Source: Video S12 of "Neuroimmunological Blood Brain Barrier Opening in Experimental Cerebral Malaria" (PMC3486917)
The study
The authors infect mice of several strains with different Plasmodium berghei or P. yoelii lines, which cause either experimental cerebral malaria or very high parasitemia, and film the small vessels of the brain cortex in living, anaesthetised mice by confocal microscopy through a cover-slipped cranial window.

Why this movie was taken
It is the high-parasitemia case in a set of recordings of platelets. A CBA/CaJ mouse was infected with P. yoelii 17XL expressing a red fluorescent protein (PyXL-RFP) and imaged at >50% parasitemia. Red: Evans blue, an injected albumin-binding plasma marker showing the vessel lumen; blood cells exclude it and appear dark. Blue: platelets, labelled by injected anti-CD41 antibody. The parasites' own fluorescence is also red, and the caption does not say whether it is displayed separately. Single panel, 50 frames, about 1.6 s apart; the printed clock runs from 00:00 to 01:19, read as min:s. No scale given.

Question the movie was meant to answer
How do platelets behave in the cortical vessels of a mouse with high parasitemia, and where is the plasma marker found?

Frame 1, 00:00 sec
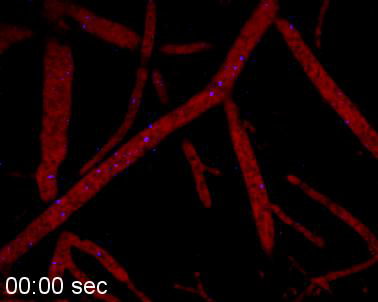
The cortical microcirculation carries plasma, red cells and platelets through branching venules or arterioles and capillaries, lined by endothelium whose tight junctions and low transcytosis normally keep albumin out of the brain. Evans blue bound to albumin therefore reports both the open lumen and, if it spreads into the tissue, barrier failure. Platelets normally pass a quiet endothelium singly; an activated endothelium can capture them through von Willebrand factor, P-selectin and integrins. Here more than half the red cells carry P. yoelii, so the recording asks whether sheer parasite load is enough to make platelets stick or the barrier leak.

At this moment the barrier looks intact at this resolution: plasma marker fills the large and small vessels with sharp edges, and the surrounding parenchyma is dark. Parasite RFP could add to the luminal signal, but would not mimic plasma-filled vessels this continuous. Small dark shadows throughout the lumens are blood cells excluding the dye. CD41-labelled platelets are mostly separate points, several in the long branching vessel, some near its wall, with no large aggregate or plug. Blunt vessel ends probably mark where vessels leave the optical section, not occlusions. One frame cannot separate adherent from flowing platelets; those holding position over successive 1.6 s intervals will be the attached ones.

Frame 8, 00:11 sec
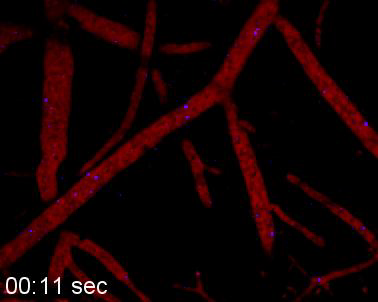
The platelets are being carried through by the blood rather than building up on the endothelium. Over these 11 seconds the CD41-labelled points appear at new places at almost every 1.6 s step, and those near the wall of the long vessel at the start have not stayed, so they were probably passing or only briefly held. Small groups in the downward branch also cleared within seconds, which argues against stable, integrin-anchored thrombi. The jumps are too large to match individual platelets, so flow direction cannot be read. Flecks outside the filled lumens are transient, perhaps noise or platelets in faint capillaries.

The blood-cell shadows also rearrange in the larger vessels, indicating continued perfusion. One dark spot at the fork of a short central capillary holds its place; it may be a lodged cell, though its type is unknown. Evans blue remains confined, and vessel widths show no clear change. So far, high parasitemia coexists with flow and no visible albumin leak.

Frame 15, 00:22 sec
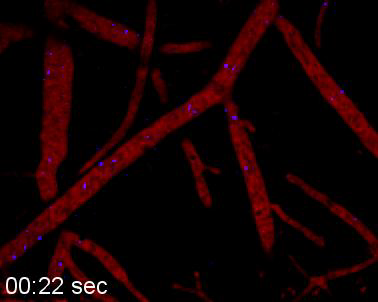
The platelets keep washing through instead of collecting on the endothelium. CD41-labelled points recur around the main bifurcation and the upper part of the descending branch, but none holds its place, so many platelets probably just pass there. One small capillary carried a row of about four platelets at 21 s, gone 1.6 s later, so even this narrow segment is still perfused.

A larger blood cell, however, seems to be slowing on the wall of the descending branch. A dark, dye-excluding shadow sits against the wall opposite the small side capillary at 17, 19 and 21 s, almost at one place, and a similar shadow lies a little farther along the same wall at 22 s. If this is one cell, it paused and then moved on, as a rolling leukocyte would; nothing here labels its type.

In the short central capillary, the dark spot near the fork remains. A platelet appeared beside it at 19 s and then left, so the segment is probably slowed rather than fully blocked.

Evans blue stays within the vessel outlines, so no albumin leak is visible by 22 s.

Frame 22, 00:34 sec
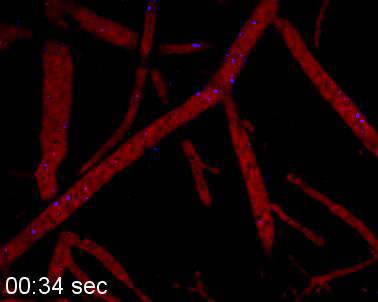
A blood cell has come to rest on the endothelium while the platelets still travel past it. The dark shadow that was just short of this site in the descending branch at 22 s reaches it at 24 s, next to the wall opposite the side capillary, and is still there at 34 s as plasma and other cells change around it. It spans roughly a third of the lumen, so the branch stays open. A firmly adherent leukocyte is the likeliest reading; in other P. yoelii 17XL hyperparasitaemic mice a few adherent leukocytes were found in cortical venules without narrowing them (PMC4256476). No cell marker proves it here.

The platelets do not gather around it. CD41 points lie close by at 24 and 26 s, then clear, and the brightest cluster elsewhere, at the wall of the long vessel at 32 s, is gone by 34 s.

The dark cell near the fork of the short central capillary also keeps its place, although platelets appear farther along that segment, so it is probably lodged without sealing it.

One CD41 fleck just outside the long vessel recurs at nearly the same place; it does not establish extravasation. Evans blue stays within the vessels.

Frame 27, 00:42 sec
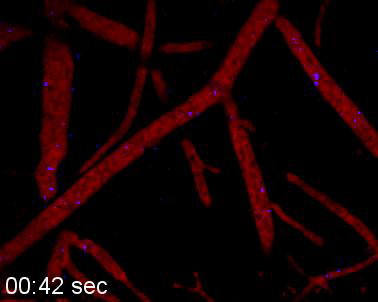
The platelets keep clearing with the blood, and the bifurcation gives the clearest test so far. The group there at 34 s has dispersed by 35 s, the junction is almost empty at 37 s, and only scattered CD41 points occupy it by 42 s. If the endothelium were capturing platelets at this branch point, a residue should remain to recruit others. The bright pair now in the neighbouring vessel was not there at 40 s.

Two larger cells do stay put: the shadow on the wall of the descending branch and the one near the fork of the short central capillary. Neither gathers a lasting platelet patch.

Two platelets cross the short segment above the long vessel at 40 s and are gone by 42 s. In the narrow vessel that curves in beside the long one, signal recurs near one spot between 34 and 40 s and is gone by 42 s, so at most a platelet was briefly slowed.

The separate curved capillary beyond the descending branch has changed traffic: its plasma column is bright, with few cell shadows and no platelet since the early 30s of seconds. It probably receives mostly plasma for now, which branching networks can deliver when cells favour other paths. Evans blue remains intravascular.

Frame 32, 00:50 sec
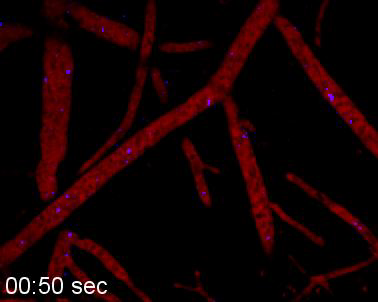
The platelets continue to pass through, and further brief groupings break up without leaving an anchored patch. The bright pair in the vessel beyond the bifurcation is gone by 44 s; the compact group there at 50 s is a new arrival. In the descending branch, the largest CD41 signal of this interval, drawn out along the vessel at 45 s, has left that spot by 47 s. Just past the bifurcation, a platelet signal at 47, 48 and 50 s shifts back and forth rather than advancing, so successive platelets are more likely than one tethered, though brief slowing is possible.

The two stationary cells now part ways. The one near the fork of the short central capillary, in place since the start, has faded by 44 s, so it probably moved on after about 42 s of lodging. The one on the wall of the descending branch remains.

In the curved capillary beyond that branch, the column stays plasma-rich and free of platelets through 48 s; two platelets arrive at 50 s as cell traffic begins to return. The fleck outside the long vessel has gone again. Evans blue remains intravascular.

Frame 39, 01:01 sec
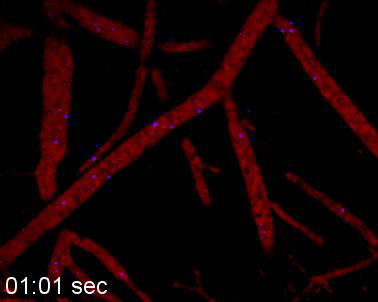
The curved capillary abruptly refills with cells. Its plasma signal, high from about 24 to 50 s, drops by roughly a quarter at 52 s and stays low, and dark shadows now take up several times more of its lumen. A gap nearly severs the column at 52 and 53 s, barely shifting, then mostly closes by 55 s as other gaps appear along the vessel; a platelet is there at 61 s. A plug or train of blood cells probably squeezed in after a spell of mainly plasma flow, slowing briefly where it filled the lumen. The side capillary nearby keeps its brightness, so focus is an unlikely cause. Cell type and infection status are unknown.

The endothelium still does not hold passing platelets. The small CD41 cluster beside the side stub is gone by 52 s, and the recurrent signal just past the bifurcation has cleared by 55 s. At 58 s several platelets line up along the descending branch, but by 60 s they too have left.

The stationary cell on that branch's wall remains, 37 s after it settled, with no platelet cap. Evans blue stays intravascular.

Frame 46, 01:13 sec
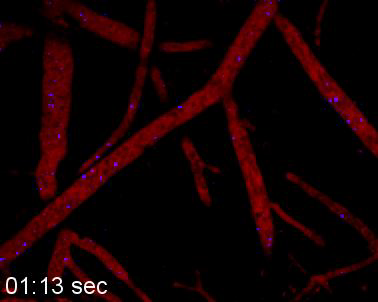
The endothelium is still not retaining platelets, even where a small side capillary leaves the descending branch. CD41-labelled platelets cluster around that origin at 63 s and have left it by 65 s; a bright group lies there and just beyond at 66 s, is gone at 68 s, and another appears at 70 s, with only one point nearby at 71 s. The stationary cell sits on the opposite wall throughout, yet these visits leave no attached platelets on it. A bright group just short of the main bifurcation at 70 s also leaves within one frame, and the neighbouring vessel carries different groups at almost every step.

Blood-cell shadows in the descending branch are drawn into streaks along its axis at 63 and 65 s, probably by rapid movement during scanning, so the held cell does not stop flow. Transit in the curved capillary looks slower: near its visible end a platelet signal advances in small steps at 66, 68 and 70 s and is gone at 71 s, although these could be separate platelets. By 73 s the narrow vessel that curves in beside the long one carries a row of about three. Evans blue stays within the vessels.

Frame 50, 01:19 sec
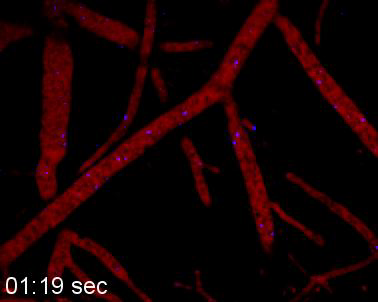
The platelets wash through to the end of the recording without leaving an attached patch. The neck of the descending branch is the busiest site: about four CD41-labelled platelets lie there at 74 s, a different, sparser set at 76 s, and a drawn-out signal just below the fork at 78 s that has left by 79 s. A pair now lies farther down, beside the side stub; it could be the same platelets moving into the branch, but identity cannot be followed. The row of three in the narrow vessel beside the long one was gone by 74 s, with platelets there again later. One platelet sits at the tip of the side stub, most likely where that small vessel leaves the optical plane.

The dark cell on the wall of the descending branch is still in place, 55 s after it settled, somewhat fainter than before. So this endothelium can hold a cell, probably a leukocyte, without holding platelets or closing the vessel.

Evans blue remains intravascular. Over these 79 s, parasitemia above 50% coexists with perfusion, no lasting platelet accumulation and no visible albumin leak in these vessels. Slow leakage, or changes outside this plane, cannot be excluded.

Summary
Cortical vessels carry plasma, blood cells and platelets past an endothelium that normally keeps albumin inside and platelets unattached. Adhesion would show as CD41 signals that hold their place or grow, and barrier failure as Evans blue spreading into the parenchyma. In this mouse, platelets appeared at new places at almost every 1.6 s step: only about 2 to 5% lay where one had been a step before, no more than 32 s apart, so repeats look like chance. Groups formed and cleared within seconds, near the bifurcation at 34 to 37 s, in the descending branch at 45 to 47 s and 58 to 60 s, and around a side capillary between 63 and 71 s. Blood-cell shadows kept rearranging, so the vessels stayed perfused. Two larger dark cells did hold still: one lodged in the short central capillary from 0 to about 42 s, and one that settled on the wall of the descending branch at 24 s and stayed to 79 s. One curved capillary ran plasma-rich from about 24 to 50 s, without platelets from 32 to 48 s, then refilled with cells at 52 s. Evans blue kept sharp vessel outlines throughout, with no clear change in calibre.

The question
Platelets circulate, singly or in short-lived groups, without building a lasting aggregate or plug. In the study's cerebral malaria recording, where platelets adhere to a venule wall, the same test gives about two thirds of CD41 signals at an unchanged place. The plasma marker is found inside the vessels: just outside them its signal stays at about 1 to 2% of that in the lumen, with no clear halo. Separate P. yoelii 17XL mice likewise showed no platelet arrest (PMC4256476).

The movie answers clearly for lasting platelet aggregates and gross leakage in this plane over 79 s. It answers only partly for brief tethering or slow leakage, because faint tissue signal may fall below the display. It cannot by itself show that parasite load is harmless, as it has no uninfected mouse.

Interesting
1. The cell on the wall of the descending branch probably rolled before it stopped: a shadow paused at 17 to 21 s, lay farther along at 22 s and was fixed from 24 s. It is likely a leukocyte, and it gathered no platelet cap, unlike arrested leukocytes in the cerebral malaria recordings. Persistence is fairly certain, identity is not. Labelled leukocytes with faster imaging would test it.

2. The curved capillary's plasma-rich spell and sudden refilling suggest that cells were diverted or held back upstream, then released. A stiff infected red cell or a leukocyte could do this, as could ordinary uneven sharing of cells at branches. Separate RFP and leukocyte labels, line scans and uninfected controls would separate these.

3. Platelets lie close together somewhat more often than random placement within the same vessels predicts, so the groups may not be chance alone. Loose circulating aggregates, flow pulses, or image compression splitting one platelet into two could each contribute. Faster uncompressed imaging and blood flow cytometry for platelet aggregates and P-selectin would distinguish them.

4. The CD41 flecks outside the filled vessels, beside the narrow vessel and beside the long one, return to the same places but are absent in most frames. That fits platelets crossing the plane in unfilled capillaries better than one arrested platelet or an autofluorescent cell. A z-stack would settle it.

